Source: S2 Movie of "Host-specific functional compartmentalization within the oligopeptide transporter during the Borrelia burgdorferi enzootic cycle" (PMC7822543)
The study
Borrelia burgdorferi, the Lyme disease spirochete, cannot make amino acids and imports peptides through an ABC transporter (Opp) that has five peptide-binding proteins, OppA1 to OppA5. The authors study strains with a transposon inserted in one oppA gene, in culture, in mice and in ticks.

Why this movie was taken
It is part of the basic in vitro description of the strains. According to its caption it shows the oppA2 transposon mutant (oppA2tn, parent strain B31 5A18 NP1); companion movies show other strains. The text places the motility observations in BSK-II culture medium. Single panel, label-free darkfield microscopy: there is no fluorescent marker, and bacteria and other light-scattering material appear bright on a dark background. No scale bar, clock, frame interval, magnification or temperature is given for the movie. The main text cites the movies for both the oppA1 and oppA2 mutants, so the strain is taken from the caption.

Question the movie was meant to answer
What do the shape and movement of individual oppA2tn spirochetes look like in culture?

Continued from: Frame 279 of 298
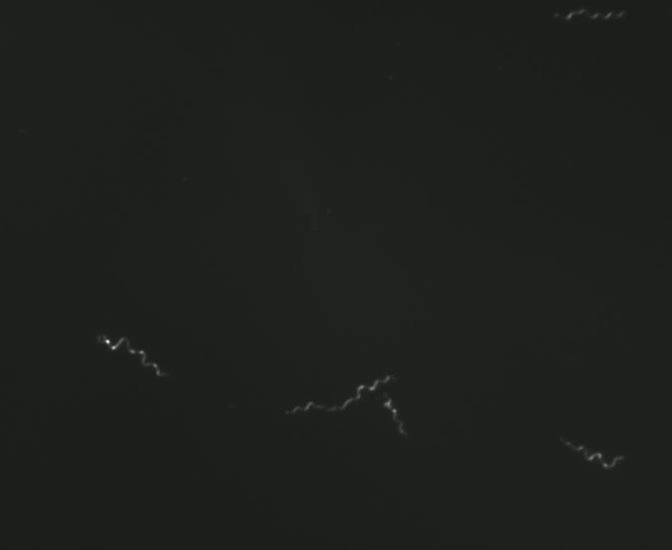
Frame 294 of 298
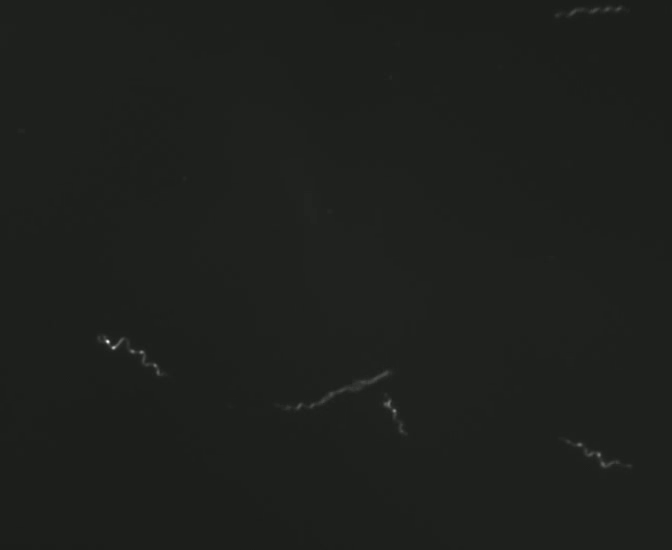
The long spirochete's junction-side half switches from slow, deep waves back to a fast-moving state, so this change is repeatable. Its waves stay distinct for about half the interval while the tip lifts and draws in. They then become shallower and, within a few frames, merge into a straight, blurred band with a doubled outline. The outer waves and the nearby still cell remain sharp, so general defocus is unlikely. Probably the flagellar bundle in this half has sped up, sweeping the wave through its envelope during each exposure.

The main bend then opens and both tips move apart. The outer tip, nearly fixed until now, slides outward by a little under a tenth of the body length. Straightening probably pushes it there, so its attachment, if any, is not rigid; this is not yet swimming.

The lower right cell holds its hook, then opens it late as the far end swings outward, another bend-and-release cycle. The upper cell loses its local kink early and straightens with its waves kept, while its whole body shifts farther sideways. Wave thrust would act along the axis, so this is probably passive drift of a cell that is not firmly attached. The left-hand cell remains frozen, and none swims away.

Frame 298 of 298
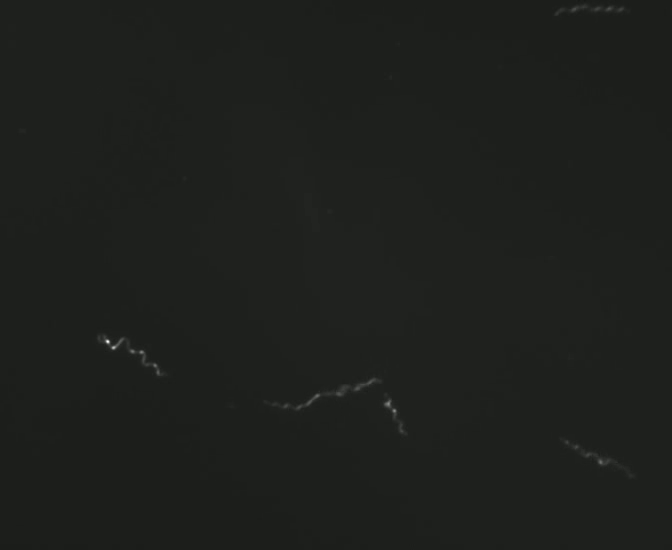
The long spirochete now slides along its own axis for the first time: its outer tip advances while the tip near the lower cell withdraws by a similar amount, about a tenth of a body length in all, mostly early in the interval. Its end-to-end length hardly changes, so straightening cannot account for this. As it slides, its blurred half regains distinct waves and a new step forms in the outer half. The two flagellar bundles probably worked together briefly, giving thrust, though release of an attachment could contribute; the waves move too fast to show which way they ran. The lower cell stays behind, confirming two separate cells.

The lower right cell flattens its bend as its far end swings downward. The upper cell arches slightly at one end; over the last quarter of the movie it has moved sideways by about a sixth of its length, probably by drift. The left-hand cell remains frozen.

These oppA2tn cells therefore keep a waved body and, in three of five, active bending; one short shift does not establish sustained swimming, and without a parental comparison nothing here shows what OppA2 contributes.

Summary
Borrelia burgdorferi gets both its shape and its movement from periplasmic flagella, which in other work are turned by motors near each pole; their rotation sends a wave along the body that drives swimming (PMC7225975). Of five oppA2tn cells followed here, three deform and two stay still throughout (frames 1–298). The lower right cell repeatedly bends and releases about one held end: it hooks by frame 8, opens by 46, re-hooks by about 74, and continues cycling to the end. The long cell kinks and straightens at changing sites (frames 121–279), mostly with its tips nearly fixed. Waves can be followed in its junction-side half, travelling toward the near tip at some times (162–172, 210–223) and away from it at others (240–252). That half blurs by frame 265, shows distinct waves by 279 and blurs again by 294. The cell then slides about a tenth of its length along its axis by 298, leaving the still lower cell behind. The upper cell sags, straightens (frame 197) and arches while keeping its wave spacing, and late on drifts sideways by about a sixth of its length. Motor-driven wave motion and flexing probably explain most of this, with attachment limiting travel.

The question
The movie answers this partly. Shape is shown fairly well: the cells are thin and waved, and small waves persist through large bends (frames 8, 81, 121, 197), so this mutant still builds a waved body, which argues for assembled periplasmic flagella. Movement is repeated flexing in three of five cells, with travelling waves in part of one cell and one short axial slide (294–298). Sustained swimming is not seen, but cells held to glass could not show it. Speeds, wave frequency and absolute size cannot be given without a frame interval or scale. The companion movies do not settle it: several parental cells shift by a body length or more, but floating particles drift the same way, and most complemented cells also stay in place. So nothing here shows whether losing OppA2 changes shape or motility.

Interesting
First, the long cell's two halves behave differently, and the roles swap: the outer half is smooth while the junction-side waves stay sharp (about 38–77), then the reverse (265, 294). The cell is about one and a half times as long as the left-hand and fully extended lower right cells, so it may be nearing division, with flagella driving each half. Bundles at the two poles turning at different speeds is the simpler alternative. In other work, cells whose whole Opp system was shut off elongated without septa and those keeping their wave oscillated in segments of about normal cell length (PMC5736914), but one long cell here cannot show such an effect. I am sure of the difference, less of its cause. A label for new cell wall, with wave frequency measured in each half, would test it.

Second, the same cell slides only after long kinking in place (294–298). Coordinated bundle rotation or release from the glass could explain it. The slide is clear, its cause uncertain. Comparing passivated with untreated glass, in methylcellulose, alongside the parent, would separate these.

Third, two cells, the left-hand one and the lower one of the fork, keep waved bodies but never move. They may be stuck, de-energised or dead; known flagellar stiffness could preserve the wave without rotation. I am sure they are still, unsure why. Membrane-potential and viability dyes, plus gentle flow to detach them, would help.

